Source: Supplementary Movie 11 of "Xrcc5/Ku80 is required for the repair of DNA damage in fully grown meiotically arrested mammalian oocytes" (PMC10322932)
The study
The authors delete Xrcc5, which encodes a component of the nonhomologous end joining DNA repair pathway, in mouse oocytes only. They expose fully grown, meiotically arrested germinal vesicle (GV) stage oocytes to etoposide, which causes DNA double-strand breaks, and compare them with wild-type oocytes.

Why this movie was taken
It is the wild-type (Xrcc5 fl/fl; Gdf9 +/+) half of a pair at the highest dose. GV oocytes were held in arrest with IBMX and exposed to 100 µg/ml etoposide for 3 h, then released from arrest and filmed during in vitro maturation. Single panel, bright field, a group of isolated oocytes. The methods say live imaging used the DNA dye SiR-DNA, shown in a green channel; whether it is visible in this movie is unsure. Images were taken every 5 min; total duration is not stated for this file, and there is no printed clock or scale bar.

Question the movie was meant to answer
After release from arrest, what happens to the germinal vesicle and to the overall shape of wild-type oocytes given this dose, and when?

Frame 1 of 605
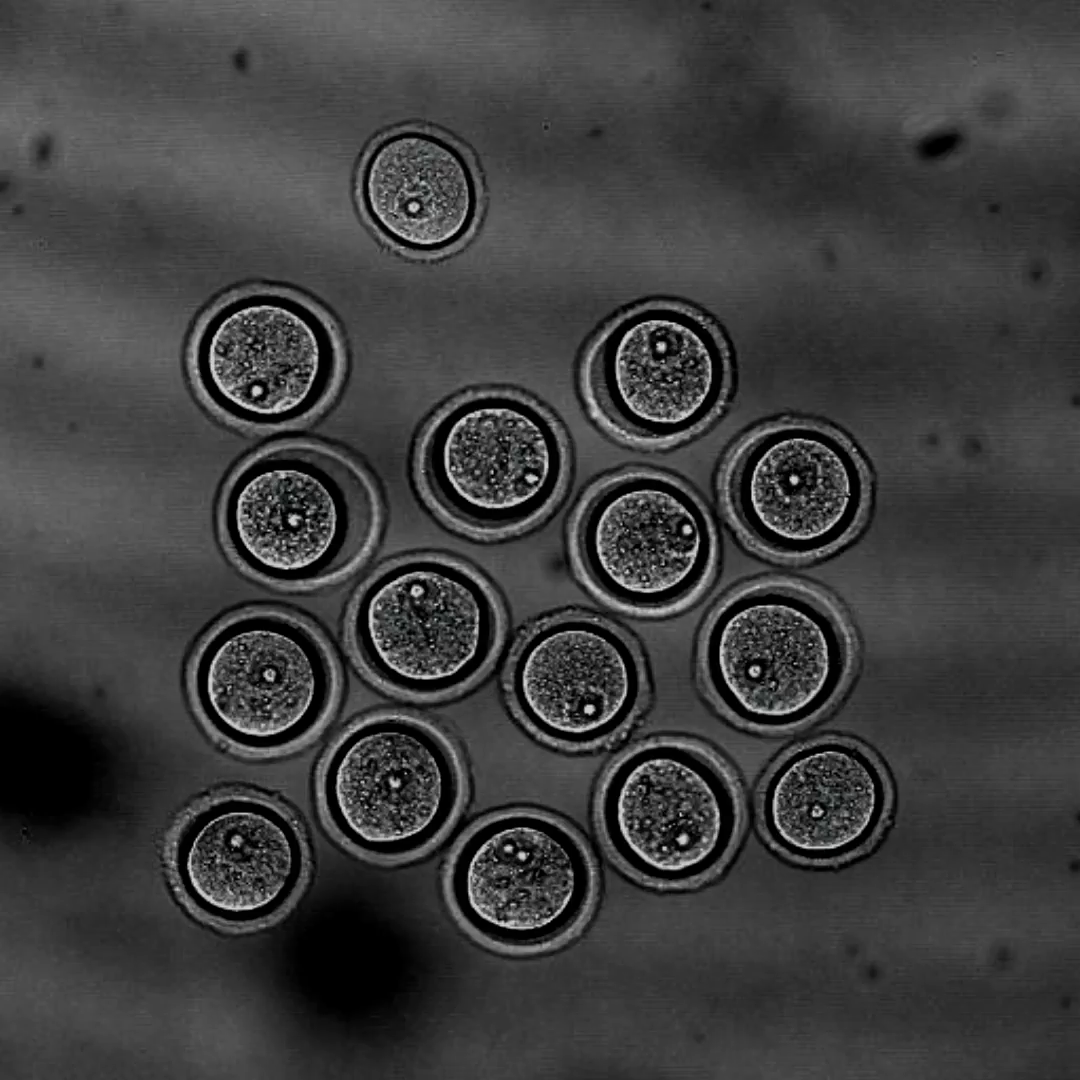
Sixteen fully grown mouse oocytes are still in prophase I arrest, each a single large cell inside its glycoprotein coat, the zona pellucida. Nearly every oocyte shows one compact, refractile nucleolus, and one near the bottom of the group shows two such bodies. The nucleolus is the best bright-field sign of an intact germinal vesicle, whose own envelope is hard to trace here. It lies off-centre in many cells. The ooplasm is granular and the cells are round, and no polar body is evident in the perivitelline space, which is already wide on one side of a few oocytes.

From other work, high cAMP keeps CDK1–cyclin B inactive, and IBMX maintains this by blocking phosphodiesterases. Once it is washed out, cAMP falls, CDK1 activates and the germinal vesicle usually breaks down within one to three hours. A spindle then assembles, migrates to the cortex and drives first polar body extrusion many hours later.

Etoposide traps topoisomerase II on cut DNA, leaving double-strand breaks. These oocytes retain Ku80, so end joining should be available. The test is whether they still resume meiosis, stay arrested or deteriorate. No SiR-DNA signal is discernible, so the damage itself cannot be seen, and the cells outwardly look healthy.

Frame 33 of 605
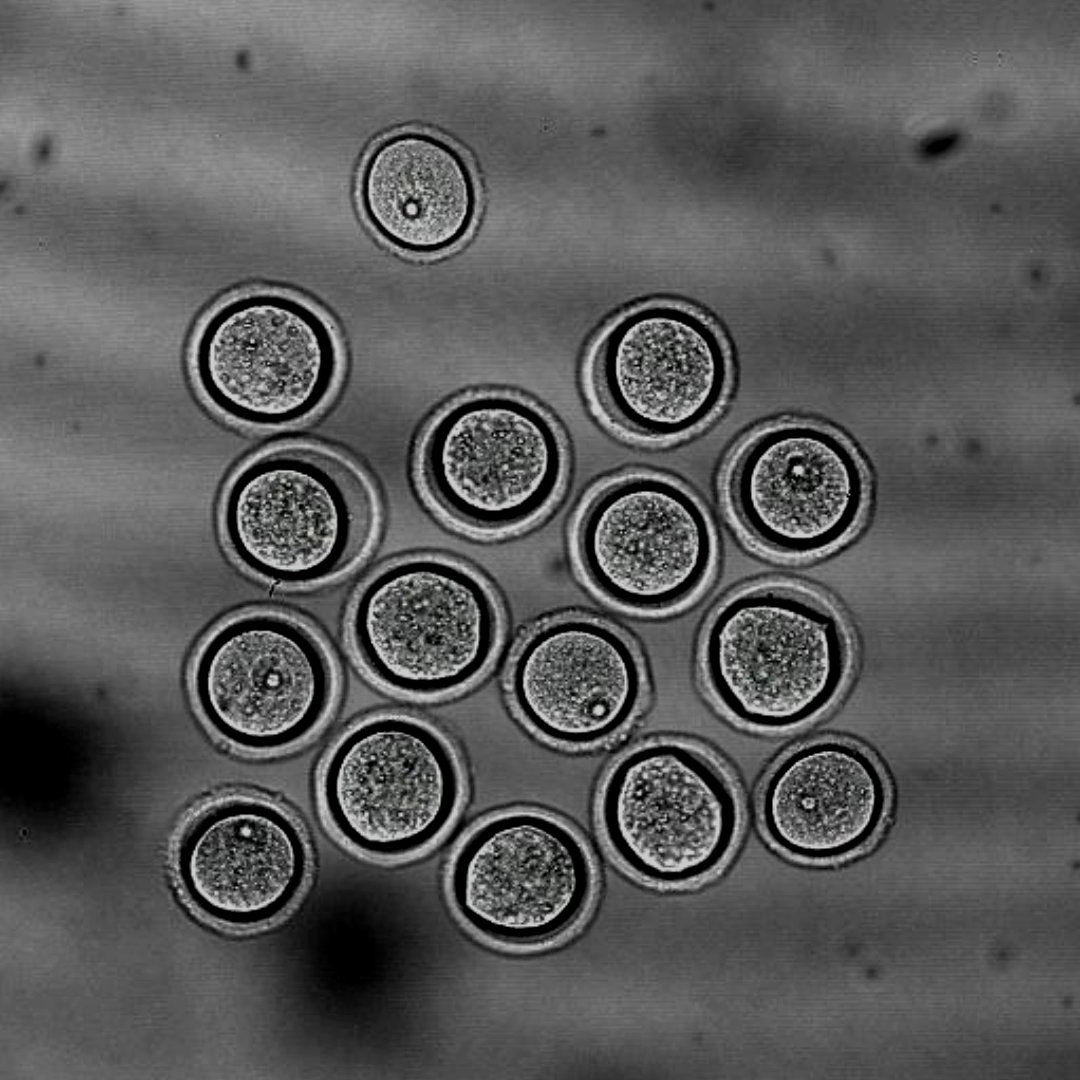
Ten of the sixteen oocytes have now resumed meiosis: each has lost its nucleolus, the bright-field sign of germinal vesicle breakdown. Two low in the group go first, and the last two, at the upper right and right of centre, change just before this frame. The clock needs care. The file holds each image for about ten frames, so this is only the fifth distinct image: 20 min at the stated 5 min spacing, but about 1 h if images are roughly 15 min apart. I favour 15 min, because this study's untreated oocytes break down at 35–65 min, and in other work etoposide shifts breakdown by 10 min at most (PMC4659839).

CDK1 is probably dissolving the lamina and nucleolus despite the breaks, which fits the absent prophase checkpoint reported in etoposide-treated oocytes (PMC4667640). Six oocytes keep a sharp nucleolus; they may be slow, checkpoint-held or less competent, and some are smaller with smoother ooplasm.

Several oocytes past breakdown flatten or turn angular, at the lower right, bottom and right, where one raises a corner. Untreated oocytes in this study deform at the same stage, so actomyosin remodelling of a softening cortex explains it better than drug damage.

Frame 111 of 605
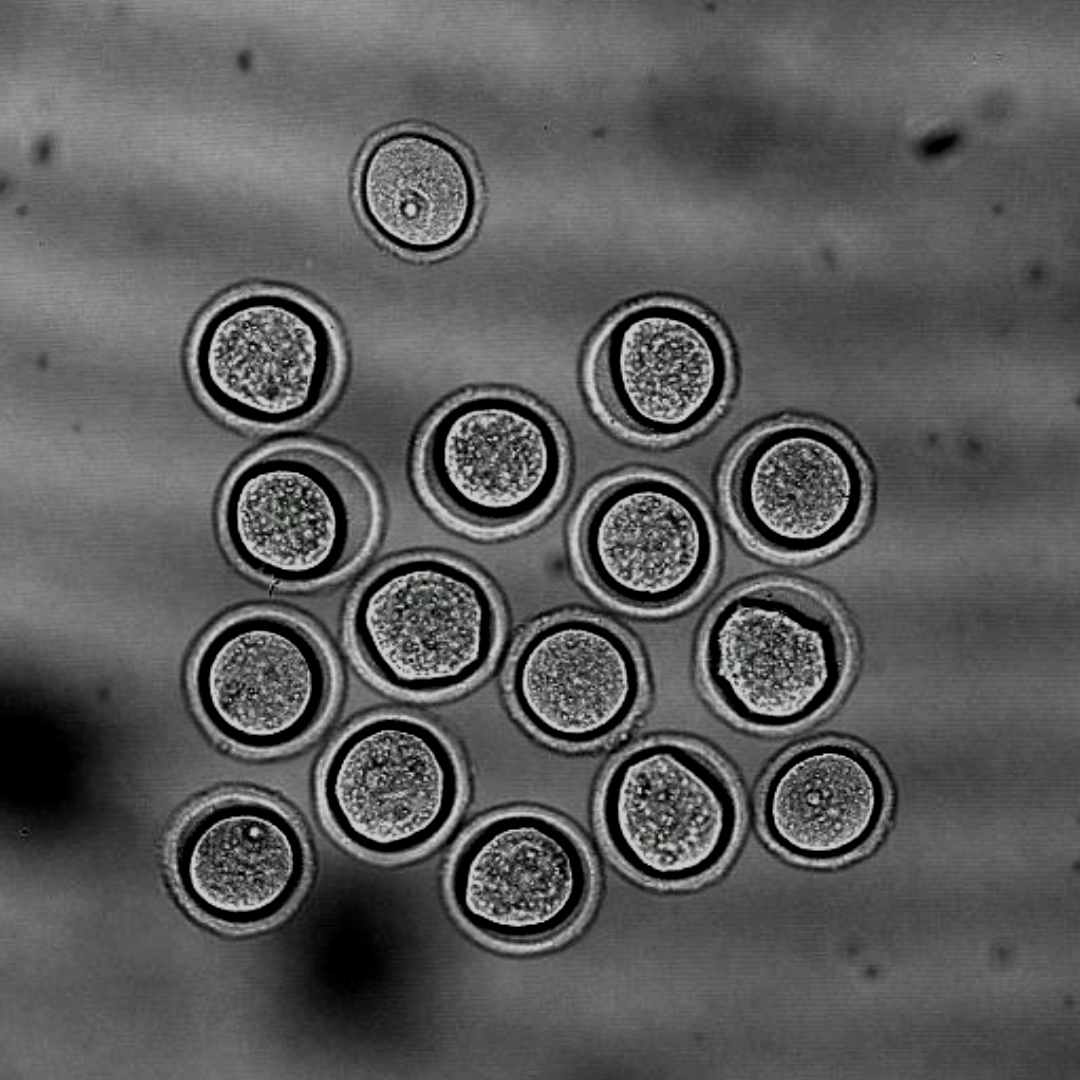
Three of the six oocytes still holding a germinal vesicle have now resumed meiosis, bringing the total to thirteen of sixteen, so these three were slow rather than permanently arrested. On the 15 min estimate, the right-edge and left-edge oocytes lose their nucleoli at about 1.25 and 1.5 h, close to untreated timing, and the central one only at about 2.25–2.5 h. CDK1 probably crossed its activation threshold late in that cell, because of a partial checkpoint delay or lower competence. Nucleoli persist in the isolated top oocyte and in the two at the lower corners.

The early group is losing its roundness. The right-hand oocyte becomes jagged, with a transient corner-like bulge, and the upper-left one gains a lasting flat side. In other work the cortex loses myosin-II and softens in meiosis I, and the spindle can deform it (PMC7125192); uneven tension in such a cortex could make several corners on one cell. This study's untreated oocytes become just as cornered before they divide normally, so the shape is not a sign of damage by itself. The late responders remain round.

No polar body is evident at about 2.75 h, as expected this early.

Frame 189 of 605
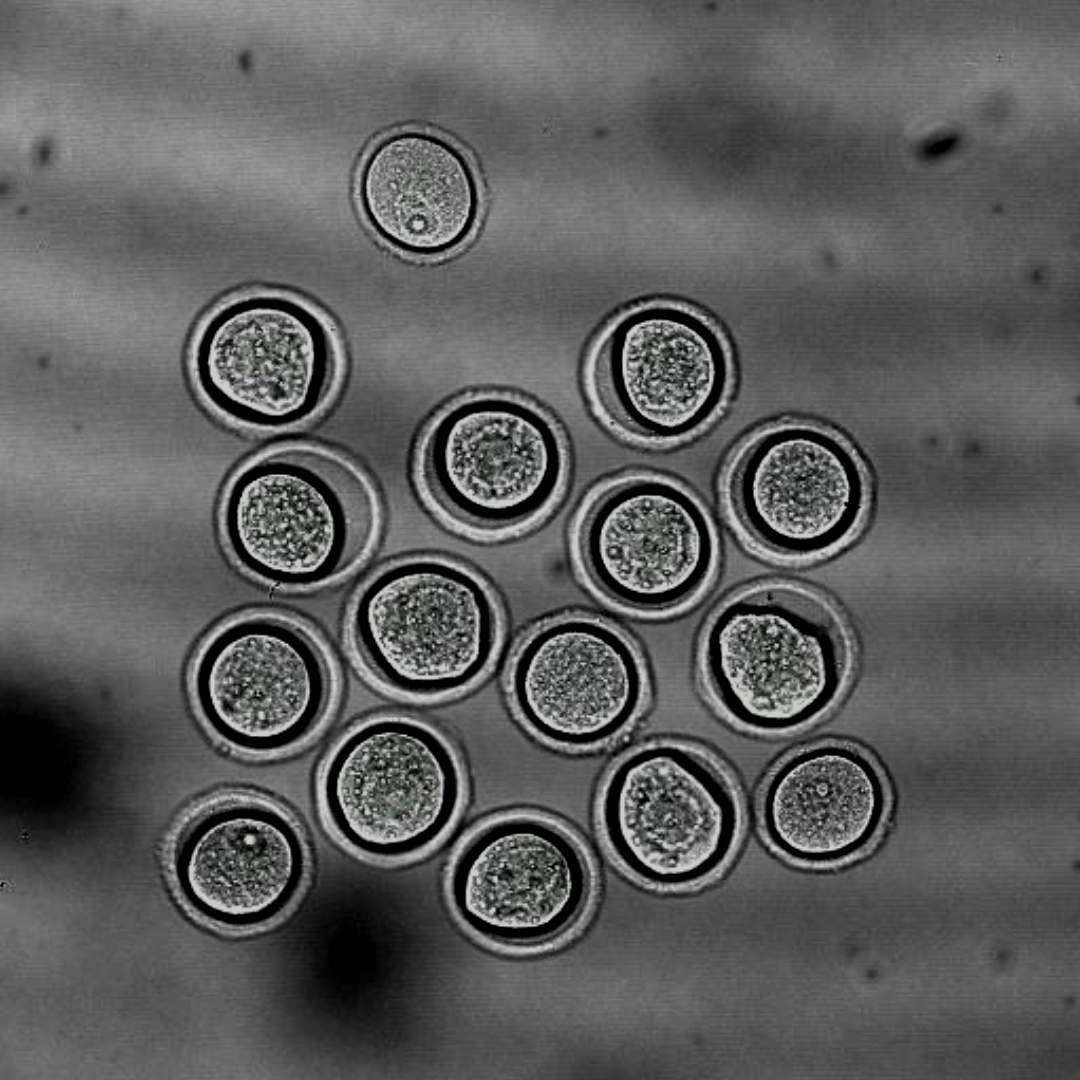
The thirteen oocytes that resumed meiosis are probably building their first spindle: none has extruded a polar body by about 4.75 h on the 15 min estimate, but this study's untreated oocytes do not begin until about 9.5 h, so this is no arrest yet. They have probably entered M phase carrying broken chromosomes, though the spindle and chromosomes cannot be seen here. The speck beside the right-hand oocyte is too small to count as a polar body.

That oocyte's jagged outline partly smooths but keeps an indented upper edge, while the flat-sided neighbours stay misshapen. No cell fragments or lyses, so the cortex is deformed but still able to remodel.

No further oocyte breaks down its germinal vesicle. In the isolated oocyte the nucleolus shifts toward the cortex, which may reflect movement of the whole nucleus. The three cells that keep a nucleolus now lag well behind the rest, so a lasting prophase arrest becomes plausible for them.

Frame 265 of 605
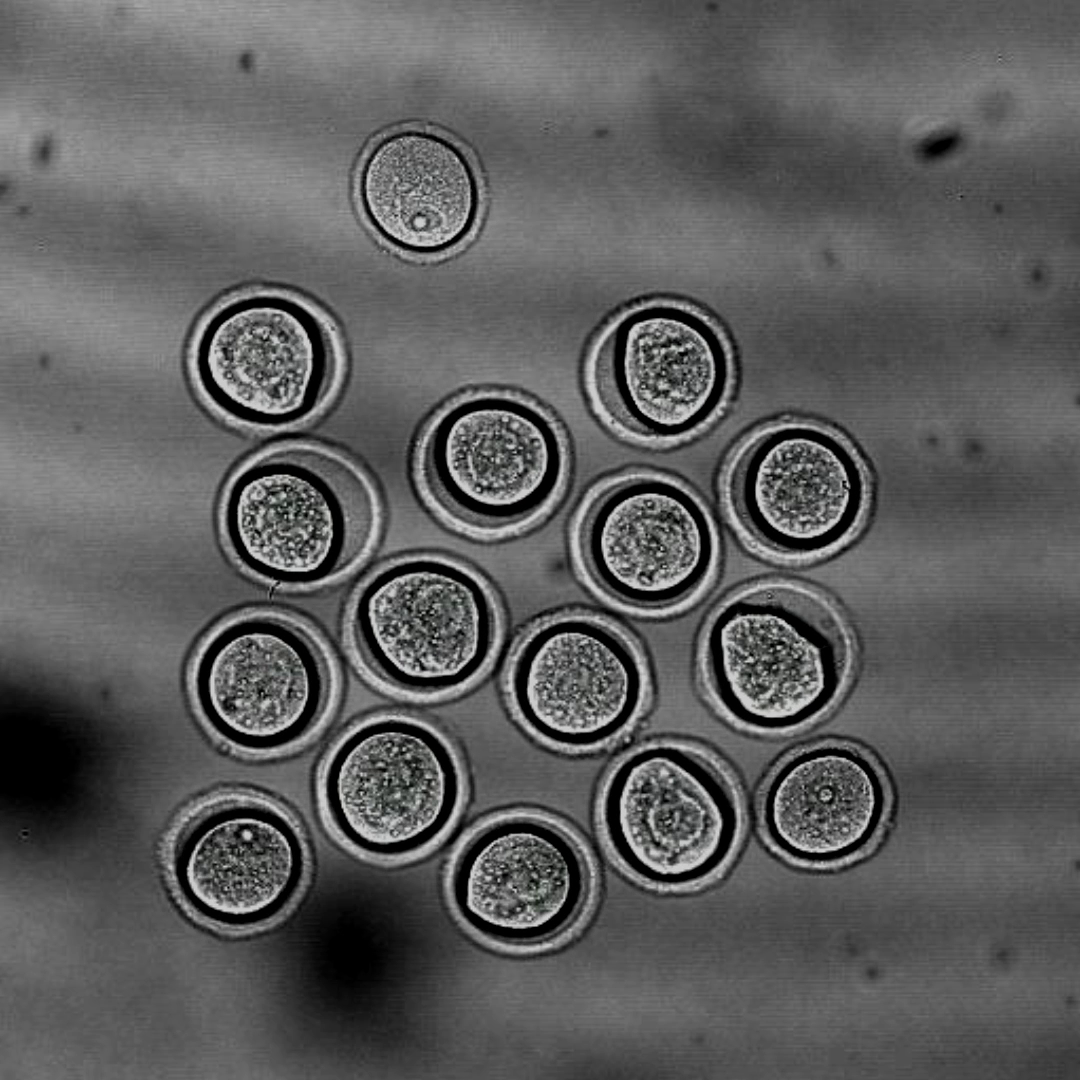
The cytoplasm of the oocytes past breakdown begins to organise around a central zone. In the angular lower-right oocyte, granules gather into a ring near the centre from about 5.5 h on the 15 min estimate. In other work, ER and then mitochondria surround the meiosis I spindle (PMC6959240), and this study's untreated oocytes form the same rings hours before dividing, so the ring probably marks a spindle assembling centrally despite the breaks. No chromosomes are resolved to confirm it.

None of the thirteen has extruded a polar body by about 6.5 h, which is still before the normal window and says nothing yet about a block.

The cortical change spreads to a late responder: the central oocyte, round until now, gains a flat, angular side two to three hours after its breakdown. The lag suggests that deformation follows entry into M phase rather than drug exposure directly. The right-hand oocyte keeps its indented edge, and none lyses or fragments.

The three germinal vesicle oocytes keep their nucleoli and smooth outlines, which strengthens the case for prophase arrest; low competence could explain it as well as a DNA damage response.

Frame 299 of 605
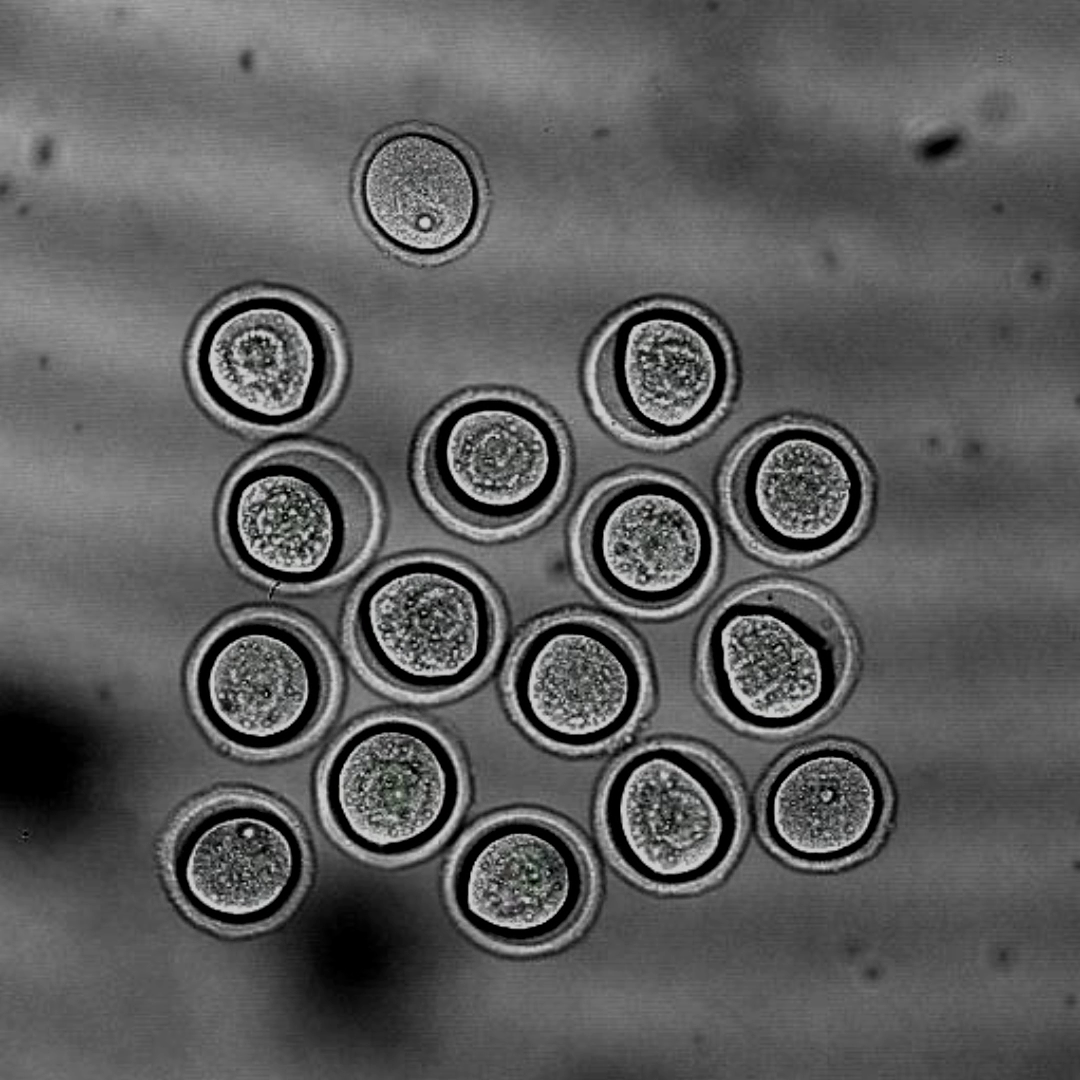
The granule rings spread to more of the thirteen oocytes past breakdown, at about 7.25 h on the 15 min estimate. In the upper-left oocyte granules gather over this interval into a clear ring around a central zone, and a fainter one forms in the round oocyte near the top centre, while the ring in the angular lower-right cell loosens. Untreated oocytes in this study carry such rings at a comparable stage, which supports organelles collecting around a central meiosis I spindle. They come and go, so local clustering remains possible in any one cell. Faint specks, possibly from the SiR-DNA channel, resolve no chromosomes and cannot decide this.

No polar body or furrow appears. Untreated oocytes have not divided at this stage either, so a block cannot yet be claimed.

The distorted cortices are mostly unchanged, although the upper-left oocyte's flat side begins to ease, and no cell lyses. The three prophase-arrested oocytes keep their nucleoli.

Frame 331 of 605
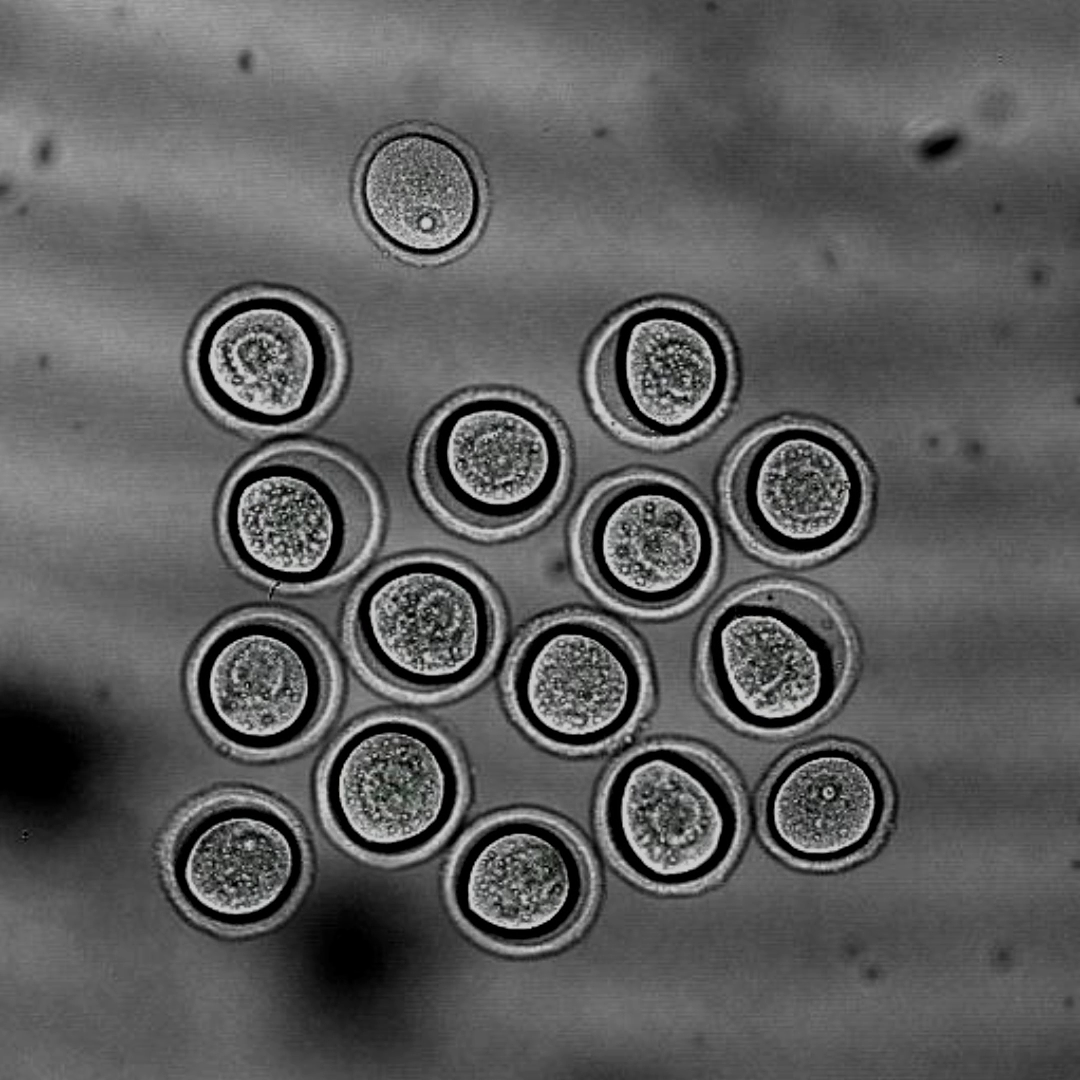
One of the three prophase-arrested oocytes is probably resuming meiosis very late. The lower-left oocyte keeps its nucleolus for most of the interval, then loses the sharp refractile body by about 8 h on the 15 min estimate, leaving only a faint granule in coarser-looking cytoplasm. That would make fourteen of sixteen past germinal vesicle breakdown, although the nucleolus drifting out of focus could look similar. If real, persistent arrest was too strong a reading for this cell: CDK1 may have slowly crept over its threshold, or a checkpoint may have lapsed. The isolated and lower-right oocytes keep clear nucleoli.

The thirteen earlier responders remain undivided, with no polar body, still short of when untreated oocytes begin. The upper-left oocyte retains its ring of granules, while the one in the round top-centre cell is less distinct. A lasting ring fits organelles held around a central spindle.

None lyses, and the right-hand oocyte's indented outline starts to smooth.

